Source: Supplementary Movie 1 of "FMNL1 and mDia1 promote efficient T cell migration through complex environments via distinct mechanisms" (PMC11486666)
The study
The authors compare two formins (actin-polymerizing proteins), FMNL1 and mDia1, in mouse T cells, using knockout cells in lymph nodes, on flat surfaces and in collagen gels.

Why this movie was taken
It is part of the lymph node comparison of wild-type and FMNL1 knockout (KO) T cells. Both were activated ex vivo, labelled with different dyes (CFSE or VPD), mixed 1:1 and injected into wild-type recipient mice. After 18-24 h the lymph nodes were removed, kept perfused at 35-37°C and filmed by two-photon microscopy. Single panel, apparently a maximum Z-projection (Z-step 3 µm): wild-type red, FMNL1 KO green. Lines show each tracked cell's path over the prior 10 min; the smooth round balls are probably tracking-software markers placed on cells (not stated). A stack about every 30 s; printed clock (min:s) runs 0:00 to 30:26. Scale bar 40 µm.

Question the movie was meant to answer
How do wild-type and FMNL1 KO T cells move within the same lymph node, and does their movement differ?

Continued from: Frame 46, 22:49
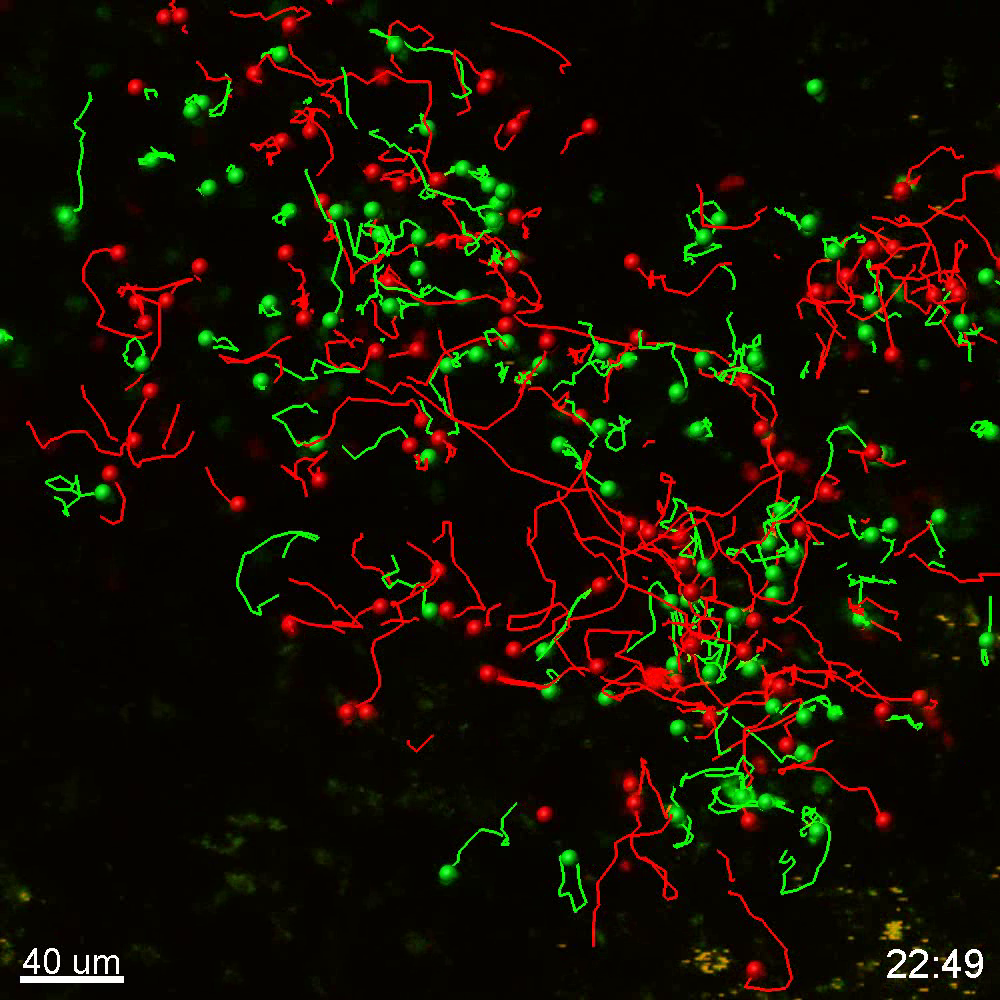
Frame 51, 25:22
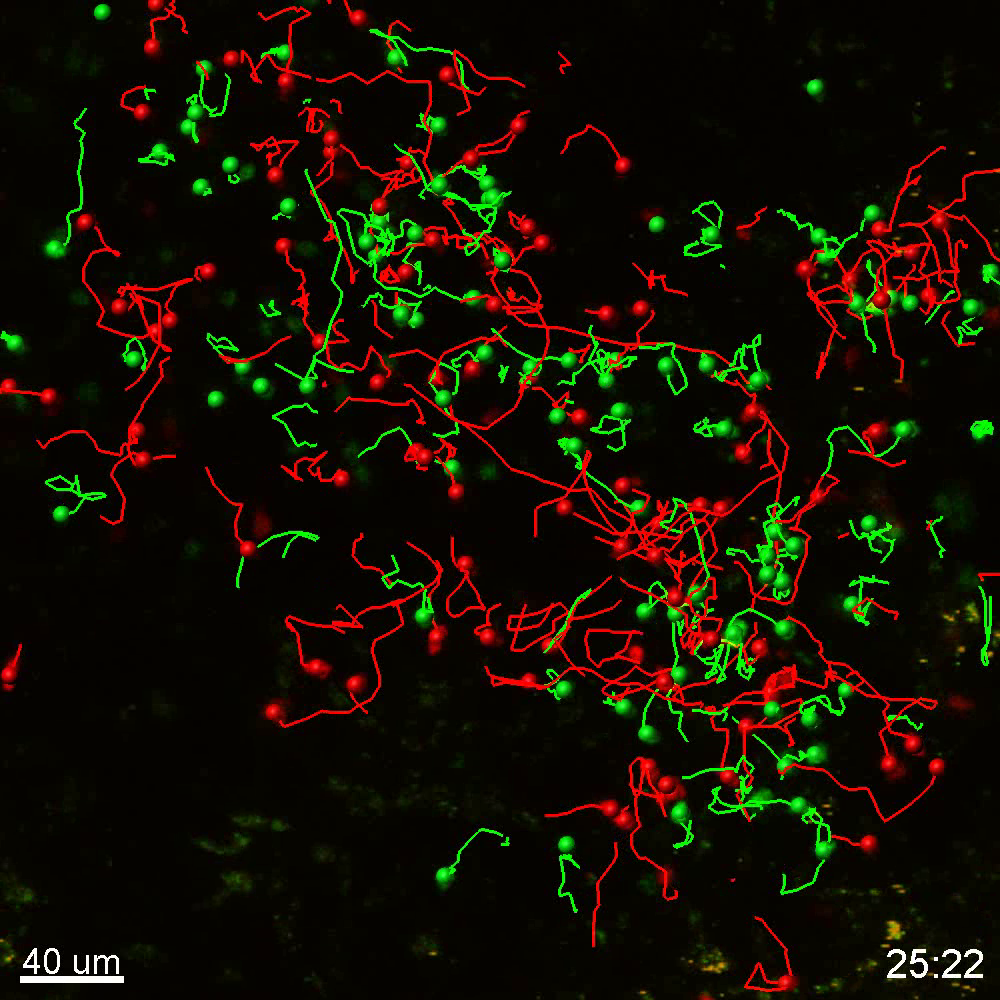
Wild-type cells continue to search individually, pausing and turning but then resuming productive advance. At upper centre, one waits about a minute, then crawls roughly 20 µm in 90 s. Along the lower edge, another covers about 25 µm in small steps, ending beside other wild-type cells, while an FMNL1 KO cell near its path shifts only about 5 µm. Two adjacent wild-type cells at lower left separate, one advancing nearly 30 µm while the other stays local.

On the curved route, one of the climbing wild-type cells passes the descending one and carries on to the corridor end, about 20 µm further, so meeting does not turn it back. This again fits a path open in both directions.

KO cells can still advance. The cell that crossed the upper cluster adds another 27 µm, so it now lies almost 80 µm from where it started eight minutes ago, averaging near 10 µm/min with few detours. FMNL1 is therefore not needed for speed or direction in every cell. Others do less: the straight runner at upper left adds about 12 µm at a slower pace, and one at far left crawls nearly 20 µm, but back across its own looped territory. Steady advance of the whole cell probably fails more often without FMNL1; these tracks cannot separate weak polarity from poor passage of the cell body.

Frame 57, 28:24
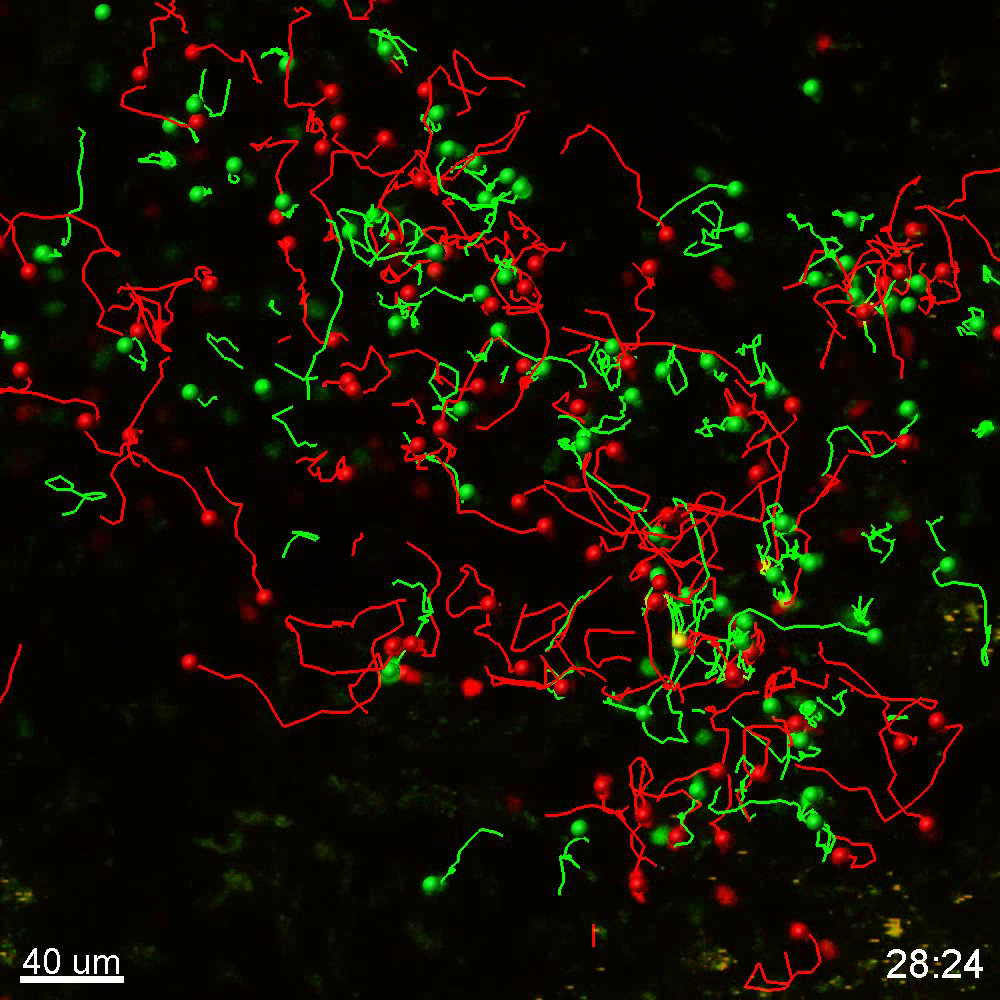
Wild-type cells are still the wider explorers, but FMNL1 KO cells again supply clear evidence that directed crawling survives without this formin. At upper left, a wild-type cell sweeps about 30 µm to the edge of the field, passing a KO cell that ends only about 5 µm from its start. This KO cell is the earlier straight runner, which now wanders locally. Two more wild-type cells, one in the sparse area and one leaving its lower edge, advance about 35-38 µm on diverging headings, near 12 µm/min.

Beside the lower dense region, however, a KO cell crawls about 35 µm almost straight at a similar speed, in successive steps rather than one suspicious jump. Another KO cell waits about 90 s, then moves roughly 20 µm toward wild-type cells. Other nucleators, probably including mDia1 and Arp2/3, can therefore support near-normal speed and persistence for minutes. FMNL1 loss seems to make such runs rarer: only 2 of about 60 KO cells move more than 20 µm, against 15 of nearly 70 wild-type cells. The upper cluster now holds about half as many tracked KO cells as at the start, so its KO cells were slow there rather than permanently held, although lost tracks and movement in depth also lower the count.

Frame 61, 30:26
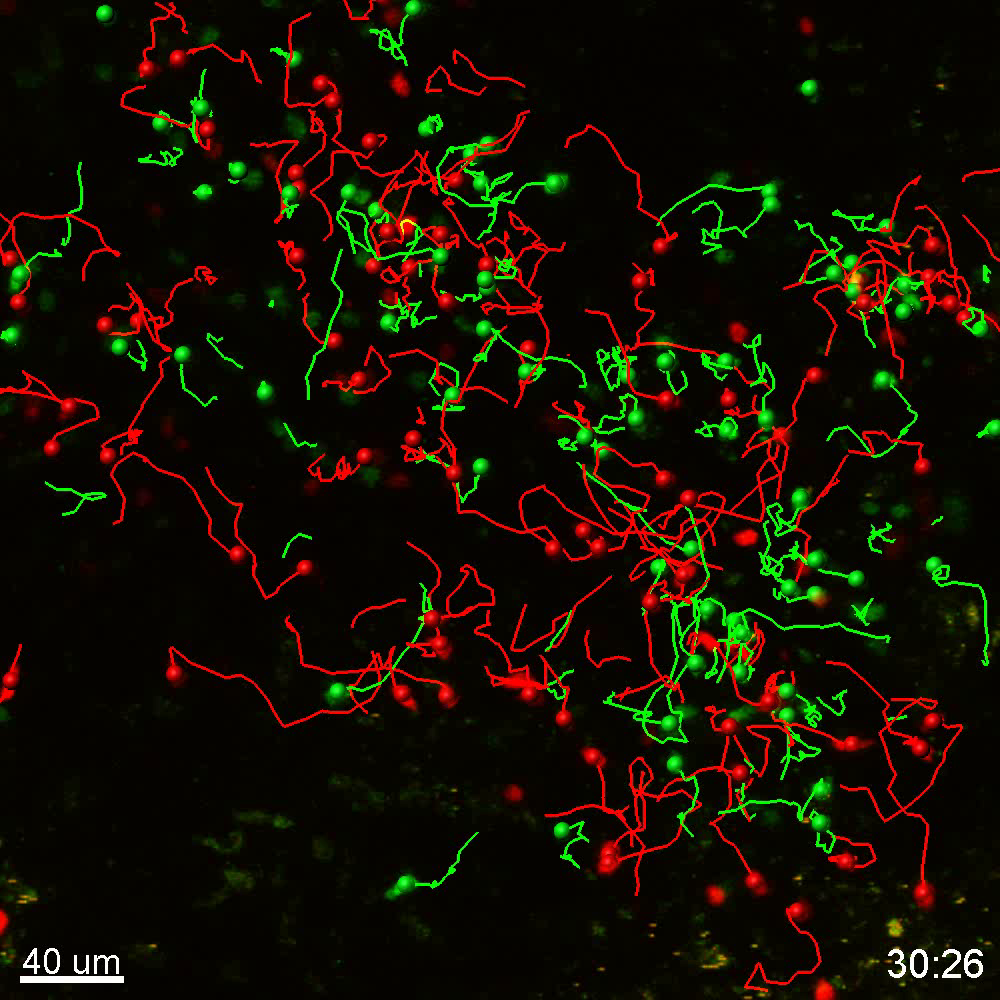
In the last two minutes, wild-type cells still make most of the longer advances, yet they also stall and reverse. One crawls about 26 µm straight down from the lower right, near 13 µm/min, and another covers roughly 20 µm in the sparse area after turning sharply upward. The wild-type runner that left the lower edge of that area now nearly stops and hooks back. Productive runs therefore end in both genotypes.

FMNL1 KO cells keep some drive: one at lower left moves about 22 µm in steady steps, and two at upper right advance about 13-15 µm each. The straight KO runner at upper left moves on by about 12 µm, so its slow spell was only temporary.

Over 30 min, FMNL1 appears to make crawling faster and less interrupted rather than to be essential for it. The typical KO cell moves at about 4.6 µm/min and the typical wild-type cell at about 6.9 µm/min, and KO cells are the slower ones in dense and sparse areas alike. Their turning differs less once cells moving at equal speed are compared, so loss of speed and extra pauses probably explain much of their confinement. Residual motility probably relies on mDia1 and Arp2/3; whether the weak point is nuclear passage, force or polarity remains unresolved here.

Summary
Activated wild-type and FMNL1 KO T cells crawl through the same lymph node, probably as amoeboid cells in which actin polymerization advances the front and myosin II helps bring the body and nucleus through gaps. At 0:00 the genotypes are mixed, so local tissue and cues are broadly shared. By 4:03 and 8:07 wild-type cells have made more of the long runs, with paths up to about 80-95 µm, while many KO cells, especially in the upper cluster, fold short paths over a small area. This contrast persists to 30:26, with wild-type cells crossing both dense and sparse regions on differing headings; the tissue itself drifts only about 5 µm in all. Both genotypes pause, turn and reverse, but KO cells pause about twice as often and advance more slowly while moving. Some KO cells still sustain real runs: one covers almost 80 µm across the upper cluster between 17:15 and 25:22, near 10 µm/min, and another about 35 µm beside the lower dense region by 28:24. Crawling therefore continues without FMNL1, probably through mDia1, Arp2/3 and other nucleators, but it is usually slower and more interrupted.

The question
Largely answered for this node. The typical wild-type cell moves at about 6.9 µm/min and the typical KO cell at about 4.6 µm/min, and over four minutes they end about 14 and 7 µm from their starts. KO cells are slower in every part of the field, so the difference does not come only from where they sit; the populations still overlap, with about 15% of KO cells faster than the typical wild-type cell. The frames at 8:07, 11:40, 17:15 and 25:22 show this best, and 20:17-28:24 show KO motility preserved in some cells. The size of the effect is less certain, because this is one projected field with broken tracks. Different dyes could also contribute without a dye swap; in the companion mDia1 KO movie, measured the same way, wild-type cells again lead (about 8.1 against 6.3 µm/min). The movie cannot show whether FMNL1 loss impairs nuclear passage, force, polarity or release from contacts.

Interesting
First, wild-type cells become more numerous in the sparse lower-left area, from about 3 tracked cells at 0:00 to about 7 from 22:49 on, while KO cells there stay at one or two. Faster cells may simply disperse into thinly occupied tissue. Moderate confidence, since depth and tracking affect counts. Count cells in 3D over time, with stroma labelled.

Second, KO cells seem heterogeneous: some run straight for minutes while others stay local. This could reflect variable compensation by mDia1, or different local pore sizes. Confidence in the variation is high, in the cause low. Track longer, confirm FMNL1 loss, and compare FMNL1/mDia1 double-deficient cells beside labelled matrix.

Third, the upper cluster slows both genotypes relative to the lower dense region, and the tight KO group in it loosens gradually, from six tracked cells early on to about three by 17:15 and one by 30:26. Tighter gaps, or contact with unlabelled dendritic cells, could retain cells there, so low displacement need not mean weak crawling. Low confidence, because cells may overlap in depth and tracks are lost. Label dendritic cells and stroma, and compare residence of both genotypes with and without LFA-1 blockade; in lymph node slices that blockade did not slow activated T cells (PMC4865483), so a change in residence would point to adhesion rather than crawling.

